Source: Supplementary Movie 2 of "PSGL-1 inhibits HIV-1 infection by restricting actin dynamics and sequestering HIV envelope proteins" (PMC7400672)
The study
The authors ask how PSGL-1, an HIV-1 restriction factor, acts on the virus, using infected cells, virions and purified proteins. PSGL-1 was already reported to be linked to cortical actin through its cytoplasmic domain (CD).

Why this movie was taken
It is a cell-free test with purified proteins. Actin filaments polymerized in vitro and labelled with a rhodamine dye (carboxytetramethylrhodamine; shown as grey on black) were mixed for 30 min with the PSGL-1 CD fused to GST (CD-GST), then injected into a flow cell coated with N-ethylmaleimide-myosin. Cofilin, an actin-depolymerizing protein, was then injected (0.2 µM in the Methods, 10 µM in the supplement). The companion Movie 1 uses GST alone. Only actin is labelled; the bright round spots are not identified. Single-panel TIRF, 100x oil objective. The Methods give one image per second for 5 min, but this file has 100 frames, so its timing is uncertain; no clock or scale bar is visible in the frames supplied.

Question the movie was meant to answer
What happens to the number, length and continuity of actin filaments over time with cofilin when CD-GST is present?

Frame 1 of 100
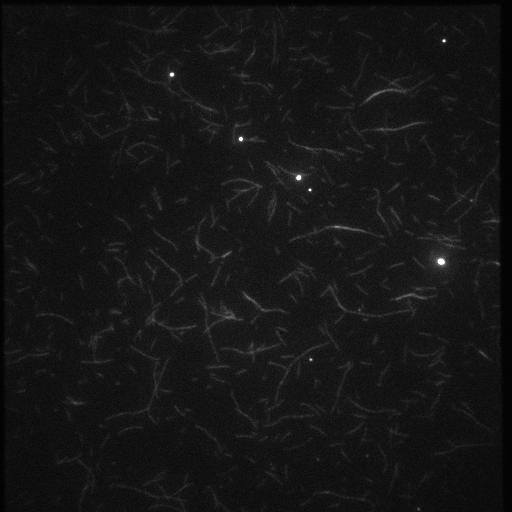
Actin filaments here are two-stranded helical polymers, stripped of the cell and held to the glass by NEM-myosin, which grips actin without walking along it. Tethering holds pieces in place, so a break should appear as a gap and a dissolving filament as a disappearance. In other work, cofilin binds cooperatively to aged, ADP-containing subunits and twists the helix; filaments tend to snap where decorated and bare stretches meet, and the new ends can lose subunits. The experiment asks whether the PSGL-1 tail, preincubated with the actin, alters that attack, perhaps by blocking cofilin's sites, stiffening filaments or bundling them.

At the start the population is largely polymeric: many short filaments, probably fragmented by handling, lie among fewer long, curved ones that are continuous over most of their length. Some stretches are brighter and taper into dimmer ends, as if two or more filaments run side by side. GST dimerizes, so CD-GST could bridge filaments, but chance overlap would look similar. The Y-shaped junctions are probably overlaps or splayed bundles, since no branching factor is listed. Neither CD-GST nor cofilin is labelled, so this frame cannot show where either is bound, or whether cofilin has arrived yet.

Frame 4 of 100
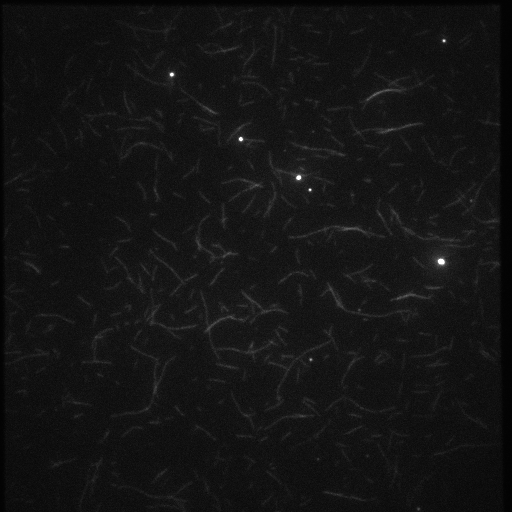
The filaments are mainly fluctuating thermally on their tethers, and cofilin-type breakdown is not yet evident. The long central filament and the long kinked one below it stay continuous along nearly the same paths, probably pinned at several NEM-myosin heads. Free ends and short filaments swing and change orientation from frame to frame. My first note overstated the tethering: many filaments are held at only one or a few points, so a short one that vanishes may simply have swung out of the thin illuminated layer or drifted away, rather than depolymerized.

The bright stretch of the central filament briefly opens into two strands, supporting the idea that separate filaments lie side by side there. Any bridging by CD-GST along that stretch must be loose or sparse, if it exists. The overall dimming arrives abruptly in this one frame, after a slight rise, and an unidentified fixed spot dims with the actin. A flicker in illumination explains that better than bleaching or subunit loss, which should be gradual. This persistence does not yet show protection, because cofilin's arrival is unmarked and there is no GST-only comparison here.

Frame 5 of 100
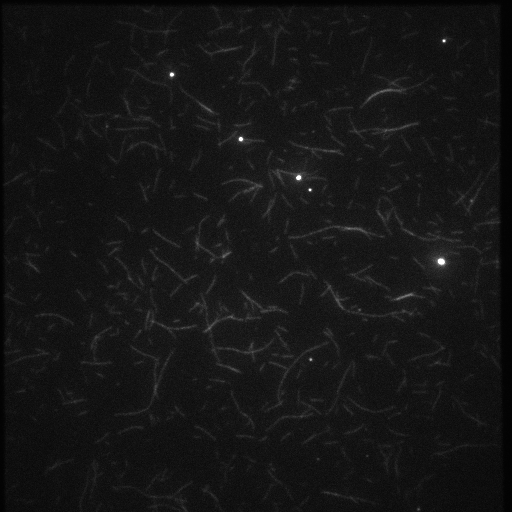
The filaments are still mostly writhing on their tethers, with no net breakdown that I can separate from this motion. The long central filament and the kinked one below it remain continuous, so any cofilin present has not visibly cut them. Loose segments rearrange sharply: the tail of the C-shaped filament left of centre swings to a new orientation, and a hairpin appears where two strands lay beside the central filament's far end. Such a tight curve could be a flexible free end, or separate filaments touching.

One candidate break deserves following. The arched filament at lower left now lines up with a short piece across a narrow gap. Severing would leave this arrangement, but so would a neighbour swinging into line, since the piece reaches beyond the arch's earlier end. Only a gap that persists or widens would favour severing.

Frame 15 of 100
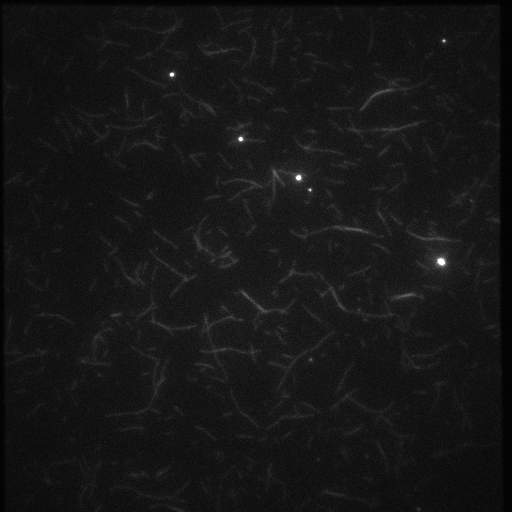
The system still shows no clear run of severing: long filaments mostly keep their continuity while loosely held parts keep bending. The central filament stays whole although its left end folds into a kink, and the long arc lower down straightens without breaking. The kinked filament's right end now stops earlier than before, but not by steady loss: its outer stretch drops away early in this interval, is back for a moment near frame 12, then is gone again. A short neighbour touching and leaving that end fits this better than a cut, though a free end lifting out of the illuminated layer would look similar.

The hairpin has opened, leaving one curved strand, so it was a passing conformation or contact. The candidate break at lower left is not supported, because I no longer see the short piece aligned across a gap. The kinked filament's upper end now nearly meets a separate arched neighbour, but contact alone does not show annealing or CD-GST bridging.

Fewer short filaments stand out in this frame only. They were still as numerous one frame earlier, and an unidentified fixed spot dims and blurs with them, so loss of focus, not detachment or depolymerization, explains it.

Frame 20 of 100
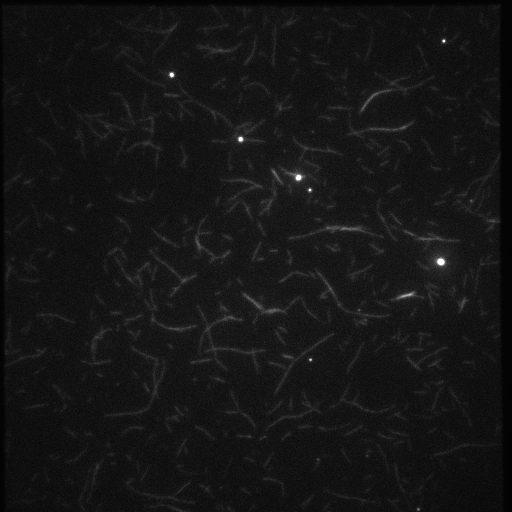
The actin population has not been visibly thinned: sharp short filaments are again plentiful across the field, and the fixed spot has sharpened with them. This confirms that their apparent scarcity was a brief loss of focus, not depolymerization or detachment.

The long filaments still carry no lasting gap. The central one unfolds the kink at its left end, showing a flexible free segment rather than a break, while its bright stretch again frays into more than one strand. That favours loosely associated filaments, although whether CD-GST or chance overlap holds them together remains open. The kinked filament's upper arm straightens and its tip swings past the neighbour it nearly met, so there was no stable join. Its right end has not re-extended, leaving loss of a piece possible but unproven.

Either cofilin is absent or not yet acting, or severing is too slow or restrained to show here; the frames cannot separate these.

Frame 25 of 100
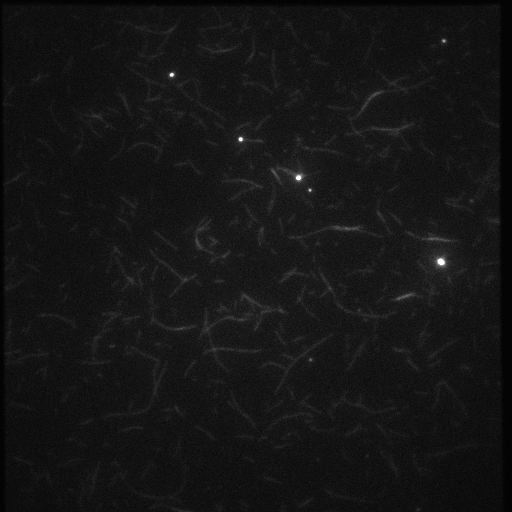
The long filaments are surviving as continuous polymers while their loose parts keep rearranging. The central filament, the kinked one and the straight diagonal one below them still span nearly the same paths with no lasting gap. The kinked filament's right end still reaches about as far as in the last note, so there is no sign of progressive shortening there.

The bright zigzag left of the kinked filament opens into diverging strands. That suggests weakly associated filaments coming apart rather than a single filament being cut, though a passing neighbour could contribute. The free end of the C-shaped filament's neighbourhood now curls inward, consistent with a flexible tail or a short filament swinging in.

Short filaments look faint and sparse now, but they were sharp and plentiful just before, after a marked focus loss had recovered. Fixed spots dim with them, so this is not evidence of depolymerization. The focus disturbance might accompany injection, but nothing here marks cofilin's arrival, so protection by CD-GST remains untested.

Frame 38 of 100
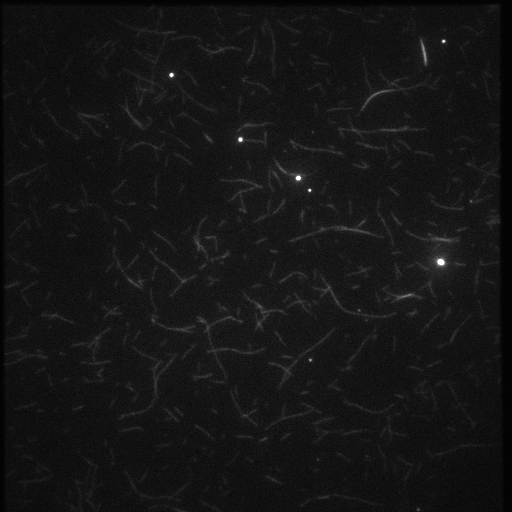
The actin population remains largely intact, and the surface is still gaining material. A bright, short rod lands near the fixed spot at upper right, faint for one frame and then fully bright. It tilts by about 15 degrees and slides by roughly half its own length before NEM-myosin holds it fast, by about frame 37, so capture probably begins at few points. Its brightness suggests several filaments side by side. CD-GST could have bundled them but is not needed: equally compact, even brighter rods land in the companion GST-alone movie, and one bright deposit there frays into many filaments.

The central, kinked and diagonal filaments show no lasting gap, and short filaments are again sharp and plentiful, supporting focus loss as the cause of their earlier faintness. The nearly horizontal filament at upper right now spans a longer, straighter path. Its right end forks on the way there, so a neighbour lying along it is the likeliest cause; growth need not be invoked. The bright bundle right of the kinked filament now splays at its ends, as the central one does, so lateral associations are loose there.

Landing can offset losses, so a steady count alone would not demonstrate protection from cofilin.

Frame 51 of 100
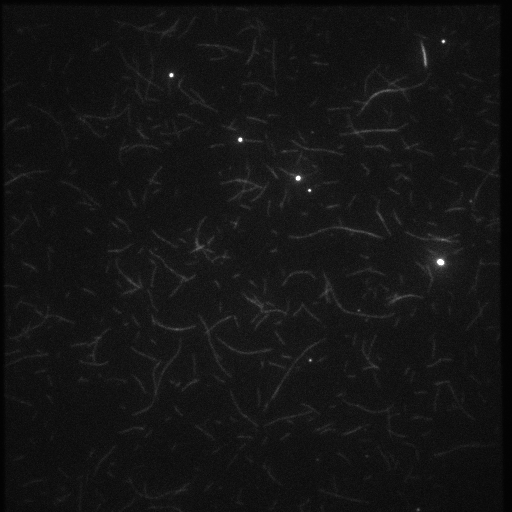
The filaments are losing loosely attached partners more clearly than they are being cut. The central filament's splayed strand leaves early in this interval, and its long backbone stays continuous as a thinner, smoother curve with roughly a quarter to a third less signal. The bundle right of the kinked filament also spreads and dims, but keeps most of its signal, so its strands rearrange more than they leave. This argues against tight CD-GST bundling at these sites, though the departing strand could have swung away, detached or depolymerized.

The nearly horizontal filament at upper right loses its extension at once, in the first frame of this interval, as expected if a neighbour had lengthened it. Its bright part draws back a little further between about frames 44 and 49, yet a dim tail still projects beyond it on and off. A sliding or departing partner strand fits this better than a clean cut.

Elsewhere, the kinked filament remains intact, while its arched neighbour curls but stays separated by a gap. The diagonal one traces a longer, smoother path at its lower end, probably as a loose end flattens. The landed rod stays put, supporting firm capture. Short filaments remain numerous, so net breakdown is still not evident, but protection cannot be inferred without knowing when cofilin arrived.

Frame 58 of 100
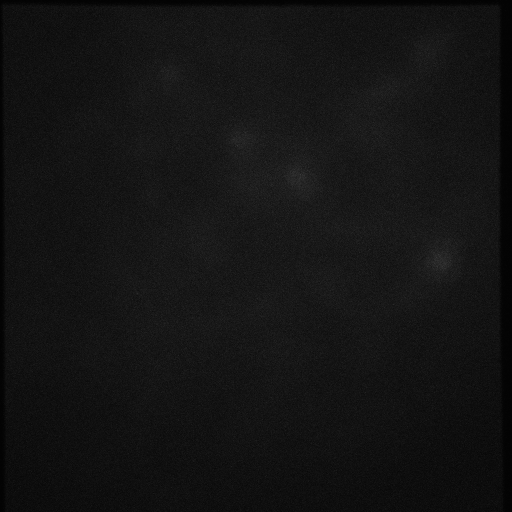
The actin has most likely not disappeared here; the whole surface has left the focal plane, so filament number, length and continuity cannot be read at this frame. The unidentified fixed spots spread into faint halos together with the filaments, which actin disassembly would not explain. The loss comes in two steps: a first blur, a partial recovery, then this deeper one.

That brief recovery is informative. The central and kinked filaments, the landed rod and many short filaments are all still in place, so the first blur removed no obvious fraction of the polymer. The nearly horizontal filament at upper right keeps its reduced length. Loose strands have moved: the arched neighbour has curled until it touches the kinked filament's upper arm, and a dim strand now splays below the bright upper-right arc, probably the one that stood above it before.

Such a strong disturbance could come from injecting cofilin, as pressure or handling shifts the flow cell, but drift or refocusing would look the same. The GST-alone movie has no such blackout although its long filaments break up, so injection need not leave this mark, and cofilin may already be present here. The test is which filaments remain when focus returns.

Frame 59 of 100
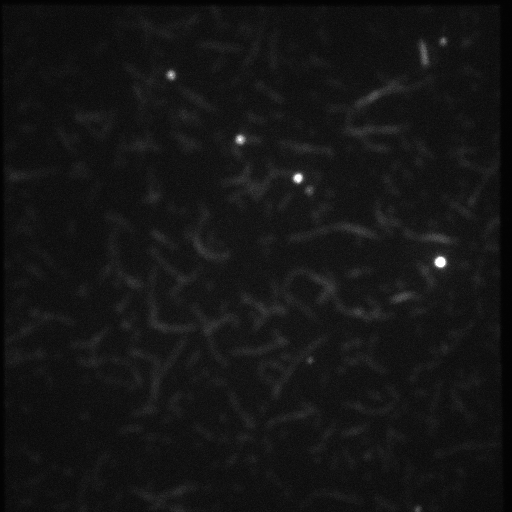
The actin polymer survived the disturbance. As focus partly returns, the central filament, the kinked one with the arched neighbour against it, the diagonal one, the C-shaped one and the landed rod all reappear in their former places, among many short filaments. This supports focus loss rather than disassembly at the last frame. It also shows that any flow from an injection did not strip the tethered filaments away wholesale.

The upper-right horizontal filament shows no marked further shortening. The arched filament and the kinked one look like a single loop here, but a gap separated them before, so this is contact and not one continuous polymer. The dark gap beyond the central filament's right end is not a new cut either: it has been there since the first frame, between two separate filaments. Filaments look broad and dim because focus is still imperfect, since the small fixed spots are blurred too, so I would not read this as thinning.

If cofilin has only just entered, this is close to time zero, but nothing here shows that, and it is not evidence of protection by CD-GST.

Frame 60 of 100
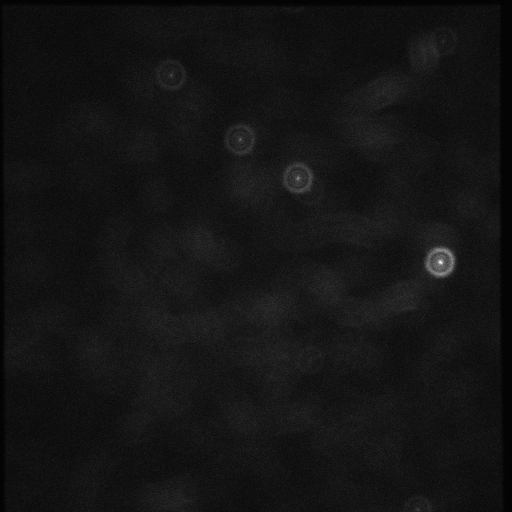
The actin most likely remains as polymer, but the surface has left focus again, so filament number, length and continuity cannot be read. The fixed spots expand into concentric rings around unchanged centres, which is defocus and not a chemical change. Diffuse haze persists where the landed rod and the upper-right filaments lay, and more faintly along the central filament's path, so labelled actin is probably still held there. Cofilin would be expected to leave gaps, shorter pieces or missing filaments while the spots stayed sharp, not to blur everything within a single frame.

The spots hold their lateral positions, so the chamber has mainly shifted in height relative to the objective. The last frame's recovery was only brief. The repeated disturbance would fit injection still under way, though refocusing or drift would too, so cofilin's time zero stays uncertain.

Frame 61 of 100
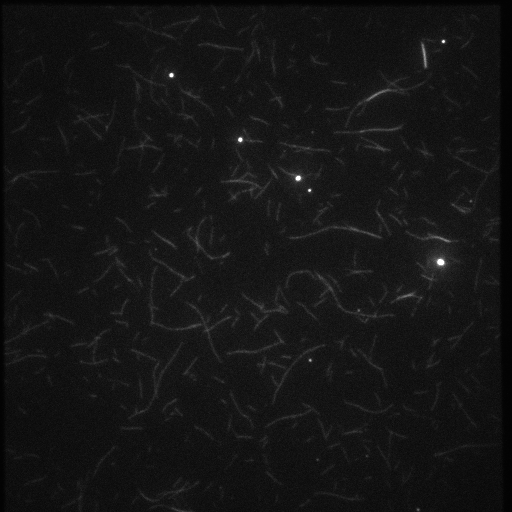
The actin network has come through the second disturbance largely intact. Sharp focus returns within one frame, and polymer cannot reassemble into the same long filaments that fast, so the blackout was optical, as suspected. The central and diagonal filaments are each continuous, the C-shaped filament, the landed rod and the upper-right horizontal filament hold their places, and short filaments are numerous. NEM-myosin's grip evidently withstood whatever moved the chamber.

The gap beyond the central filament's right end is unchanged, and the two facing ends are offset rather than in line, as expected for two filaments that were separate from the start. The arched neighbour lies side by side with the kinked filament's upper arm, so the smooth loop they now form is a contact between two filaments and says nothing about severing either way.

If cofilin entered during the disturbance, it has caused no wholesale severing yet. This sharp view is a useful baseline for later loss, but it is too early to credit CD-GST with protection.

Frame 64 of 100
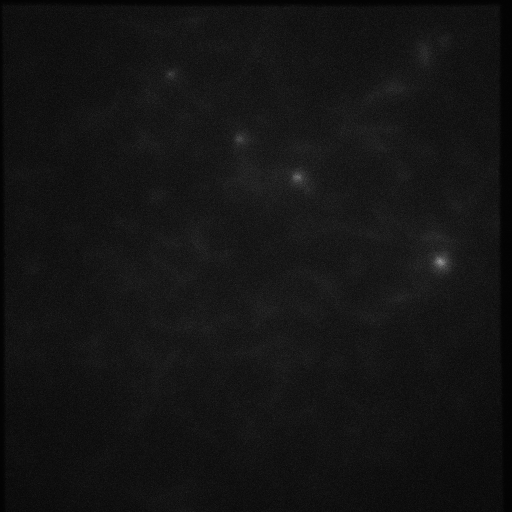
The filaments stay polymeric and continuous up to a third loss of focus, and this frame cannot report on cofilin. Just before it, the central and upper-right horizontal filaments keep their lengths and the landed rod stays put. Short filaments keep swinging on their tethers. The arched neighbour still runs smoothly onto the kinked filament's arm, so their contact lasts, but it remains a contact: neither chance overlap nor CD-GST bridging can be told from it. The dim strand below the upper-right arc stays splayed, showing how loosely filaments are held together there.

All filaments fade before the blackout, most strongly in the lower part of the field. Small fixed spots fade with them, so uneven focus or illumination explains this better than subunit loss. The spots then become halos without shifting sideways, while haze persists at the rod and the upper-right filaments, so actin there is probably still held.

The disturbance is evidently not over, so cofilin's entry remains undated and protection by CD-GST untested.

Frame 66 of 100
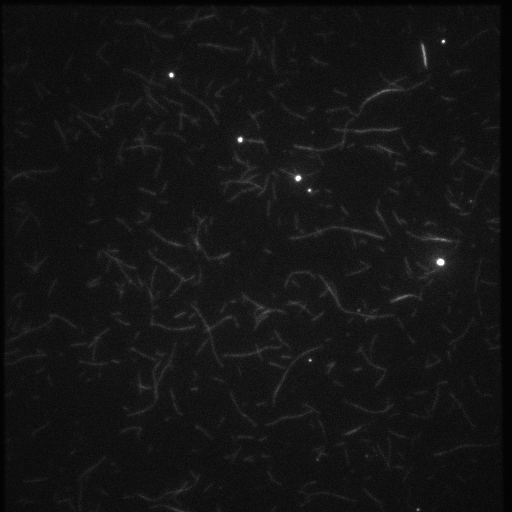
The actin has come through the third loss of focus still polymeric, with no wholesale severing. Long outlines re-emerge faintly and then sharpen together with the fixed spots, and reassembly could not rebuild the same paths so quickly. The central, diagonal and upper-right horizontal filaments are each continuous, the landed rod stays put, and short filaments remain numerous, so NEM-myosin is still holding most of the population.

A narrow dark gap now separates the arched filament from the kinked one's arm. This is not a fresh cut: the two were separate filaments with a gap between them for most of the movie's first half, came into contact shortly before the disturbance, and have now drawn apart again. The contact was therefore weak, whether chance or CD-GST made it. The strand below the upper-right arc has shifted too, and now forms a thin, wavy link down towards the horizontal filament.

Survival of the long filaments fits little or restrained cofilin attack, but without cofilin's arrival time it does not yet show protection by CD-GST.

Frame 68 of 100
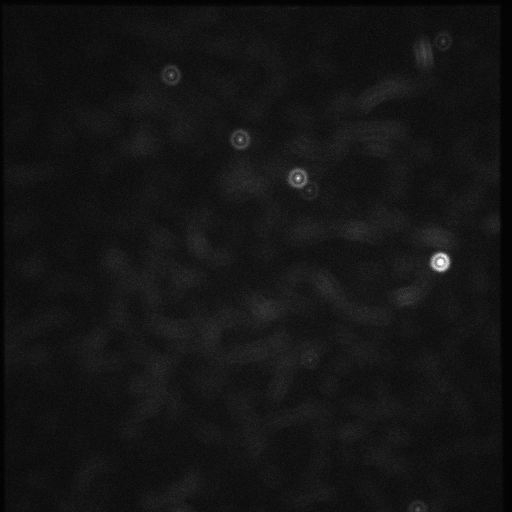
The actin is most likely still polymeric and held at the glass, but a fourth loss of focus hides whether cofilin is cutting it. One frame earlier, already slightly blurred, the central, diagonal and upper-right horizontal filaments and the landed rod kept their paths, so no wholesale loss preceded this blackout. Broad haze now follows the rod, the central filament, the C-shaped filament and the kinked filament's lower arm, while the fixed spots become rings on unchanged centres. Dissolved actin would not keep these outlines.

The arched filament and the kinked one stay close together before the blur, with no recession of either end, as expected for two intact neighbours. The thin link below the bright upper-right arc was lost in that blurred frame. It had lain there only since the first focus loss and had changed shape since, so a loose strand moving away is plausible, although dim single filaments also fade first as focus goes.

Repeated disturbances could reflect injection or refocusing, so cofilin's arrival remains undated, and this survival cannot be credited to CD-GST.

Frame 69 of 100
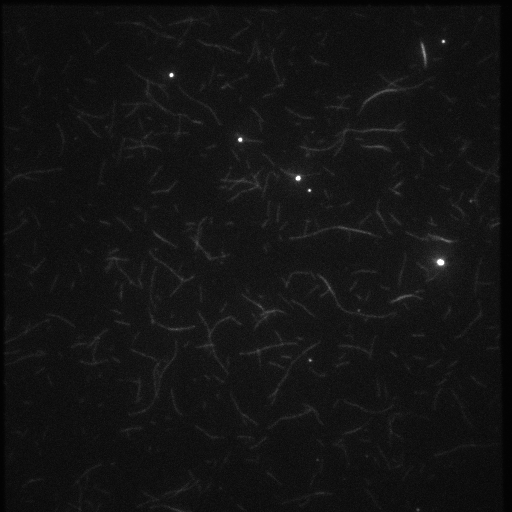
The actin has survived the fourth focus loss as polymer, still held by NEM-myosin, and no wave of severing took place during the blackout. Sharp filaments return within one frame: the central, diagonal and upper-right horizontal filaments are each continuous along their old paths, the landed rod is in place, and short filaments are numerous across the field.

The gap between the arched filament and the kinked one is still there in good focus. The kinked arm is brighter than the dim arch and slightly offset from it, and neither end has receded, which again marks them as two filaments that touched for a while and then parted.

The thin link below the bright upper-right arc has not returned, so blur alone may not explain its loss. It was a loose strand that had been there only since the first focus loss, and the bright arc itself keeps its length, so detachment or swinging away is likelier than a cut through the arc. A short curved filament now lies beyond the diagonal filament's upper end, separated from it by a clear gap. These isolated changes show neither cofilin attack nor protection by CD-GST.

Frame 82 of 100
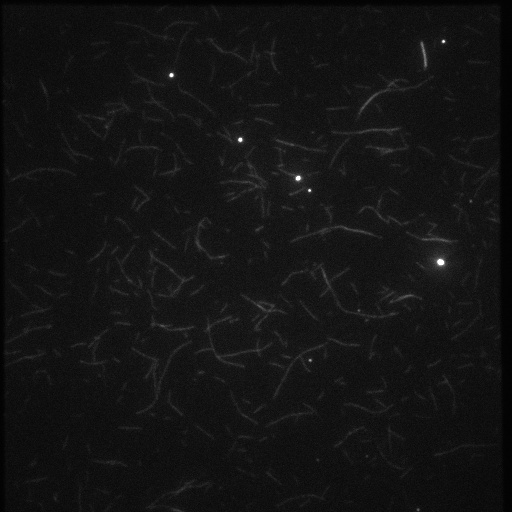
The actin filaments remain long, continuous polymers through a fifth loss of focus and then through the longest clear stretch since the disturbance began. The central filament, the bright arc and the landed rod keep their lengths, and short filaments remain numerous. If cofilin has entered, its severing is too slow or restrained to thin this population visibly so far.

Two pairs of filaments touch and part. The arched filament meets the kinked one's arm again briefly and separates, and that arm's upper end straightens upward beyond its former limit, without either end receding. The short filament beyond the diagonal one lies against its upper end, parts, joins again and is offset once more by now, so the diagonal only seems to lengthen. Such quick making and breaking of end contacts fits thermal motion of separate filaments, not severing followed by annealing.

Beside the upper-right horizontal filament, the left strand separates and is replaced by two separate pieces. That happened mostly during the blur, so severing, swinging or fresh capture all fit. Without cofilin's arrival time, this persistence still cannot be assigned to CD-GST.

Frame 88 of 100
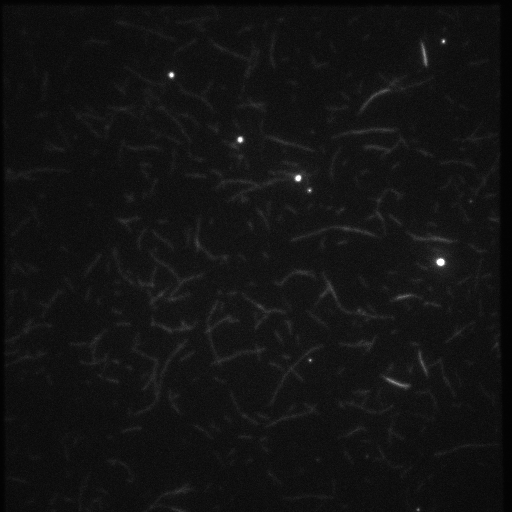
The surface is still capturing actin from solution, and one long filament shows a gap that is better read as two filaments parting. A bright, short rod appears near full length within about one frame at lower right. A second follows beside it, faint before it brightens. Growth could hardly build them so fast, so they probably landed on NEM-myosin. Their brightness suggests several filaments side by side, so compact bundles may exist in solution. CD-GST is not required for them, because similar rods also land in the GST-alone movie; whether it adds to them is unproven.

The diagonal filament runs smoothly into a rightward extension for several frames, then a gap opens and the outer piece stays nearby. Cofilin severing would leave this arrangement, but the outer piece was a separate filament before it first touched the diagonal one, and the two have already joined and parted, so renewed separation is the better reading.

A short filament crossing the kinked one's lower arm changes from an X to a Y, supporting overlap rather than branching. The central filament stays continuous. Slight final blur explains the general dimming, and CD-GST protection remains unproven.

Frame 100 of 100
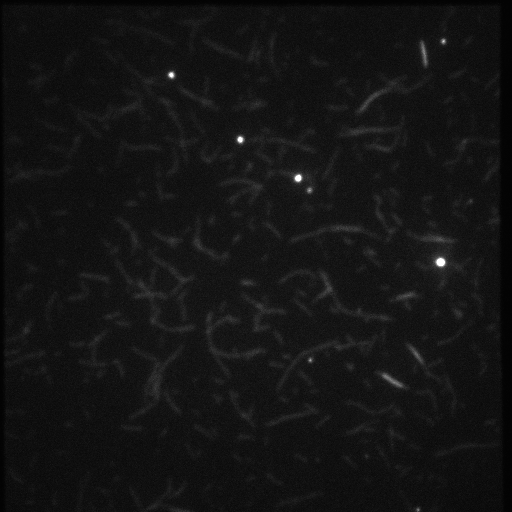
The actin population ends this movie largely polymeric, with no wave of severing. The central filament stays continuous through another brief blur, and its middle brightens again from about frame 92, as if a partner strand had come back alongside. Its right end touches a curled neighbour, then separates without shortening.

The diagonal filament and its outer piece line up, part, overlap side by side and line up again. That marks two filaments touching, not a cut that annealed. Both newly landed rods stay captured, yet the lower one bends and straightens while the other pivots, so neither is rigidly pinned along its length. Mild defocus broadens filaments and small spots in the last frames.

The GST-alone movie ends differently: a long curved filament opens gaps and loses pieces, and few long filaments remain. The contrast supports CD-GST slowing cofilin, by blocking binding or severing, if dose and timing matched. Cofilin's activity in this chamber is still unmarked. Dose matters too: in other work, fully decorated filaments are more stable than partly decorated ones, which break at bare-decorated boundaries (PMC7961102), so near-saturation would also spare filaments.

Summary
NEM-myosin holds preformed actin filaments on the glass, so cofilin attack should appear as gaps, shorter pieces or missing filaments. The population stayed largely polymeric throughout. In frames 1-51, loosely tethered parts bent, swung and touched, while the central filament stayed continuous as a loosely attached strand left it. The upper-right horizontal filament lost an extension at frame 39, probably a departing neighbour. A bright rod landed at frames 31-32, and two more at frames 85-88.

Repeated focus losses, deepest at frames 56, 58, 60, 64, 68 and 70-72, hid the filaments. They reappeared along the same paths at frames 57, 59, 61, 66, 69 and 74, so the blackouts were optical. These could accompany cofilin injection, but drift or refocusing also fits, and the GST-alone movie has no such blackouts. The gaps beside the kinked, central and diagonal filaments are not cuts: each lies between filaments that were already separate, and the kinked and diagonal pairs touched and parted. Times are frame numbers because the interval is uncertain.

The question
With CD-GST present, long filaments mostly kept their length and continuity. In sharp frames the ten longest traced pieces shortened by about 16% between frames 1-14 and 75-91, and the number of traced pieces fell about 15%. Much of that came by frame 35, along with a drop in brightness, so part may not be real loss. With GST alone, the same measure shortened by about 38%, pieces of at least 50 pixels fell by nearly half, and piece number first rose about 20%, as fragmentation would give, although landing can add pieces. One long curved filament there visibly opens gaps and loses pieces. Frames 1, 26, 61, 69 and 91 show the survival best.

The movie answers the descriptive question, and the comparison supports CD-GST slowing cofilin. It does not prove it: there is one movie per condition, the starting filaments differ, cofilin's arrival is unmarked, the doses reported differ, and inactive, late or near-saturating cofilin in this chamber would also spare filaments. It cannot separate blocked binding from blocked severing.

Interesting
First, bright short rods land here, but also with GST alone, where they are brighter and one bright deposit frays into many filaments after landing. They are probably bundles captured from solution, and CD-GST is not needed to make them. Landing is fairly certain; what holds them together is unknown. Counts of rods with actin alone, GST and monomeric CD would test it.

Second, the bright stretch of the central filament frays in frames 4 and 20, thins by about frame 45 and brightens again from frame 92. Lateral contacts there are loose and reversible, unlike the rods, so CD-GST binding may be sparse or may not bundle there. Fraying is fairly clear, the cause unknown. Two-colour imaging of actin and CD-GST, with a dose series, would test it.

Third, the diagonal filament and a separate outer piece join and part repeatedly between frames 75 and 100, and overlap side by side near frame 97. Brief end contacts can therefore mimic both severing and annealing in a single frame. Confidence is fairly high. Mixing differently labelled filaments would settle it.

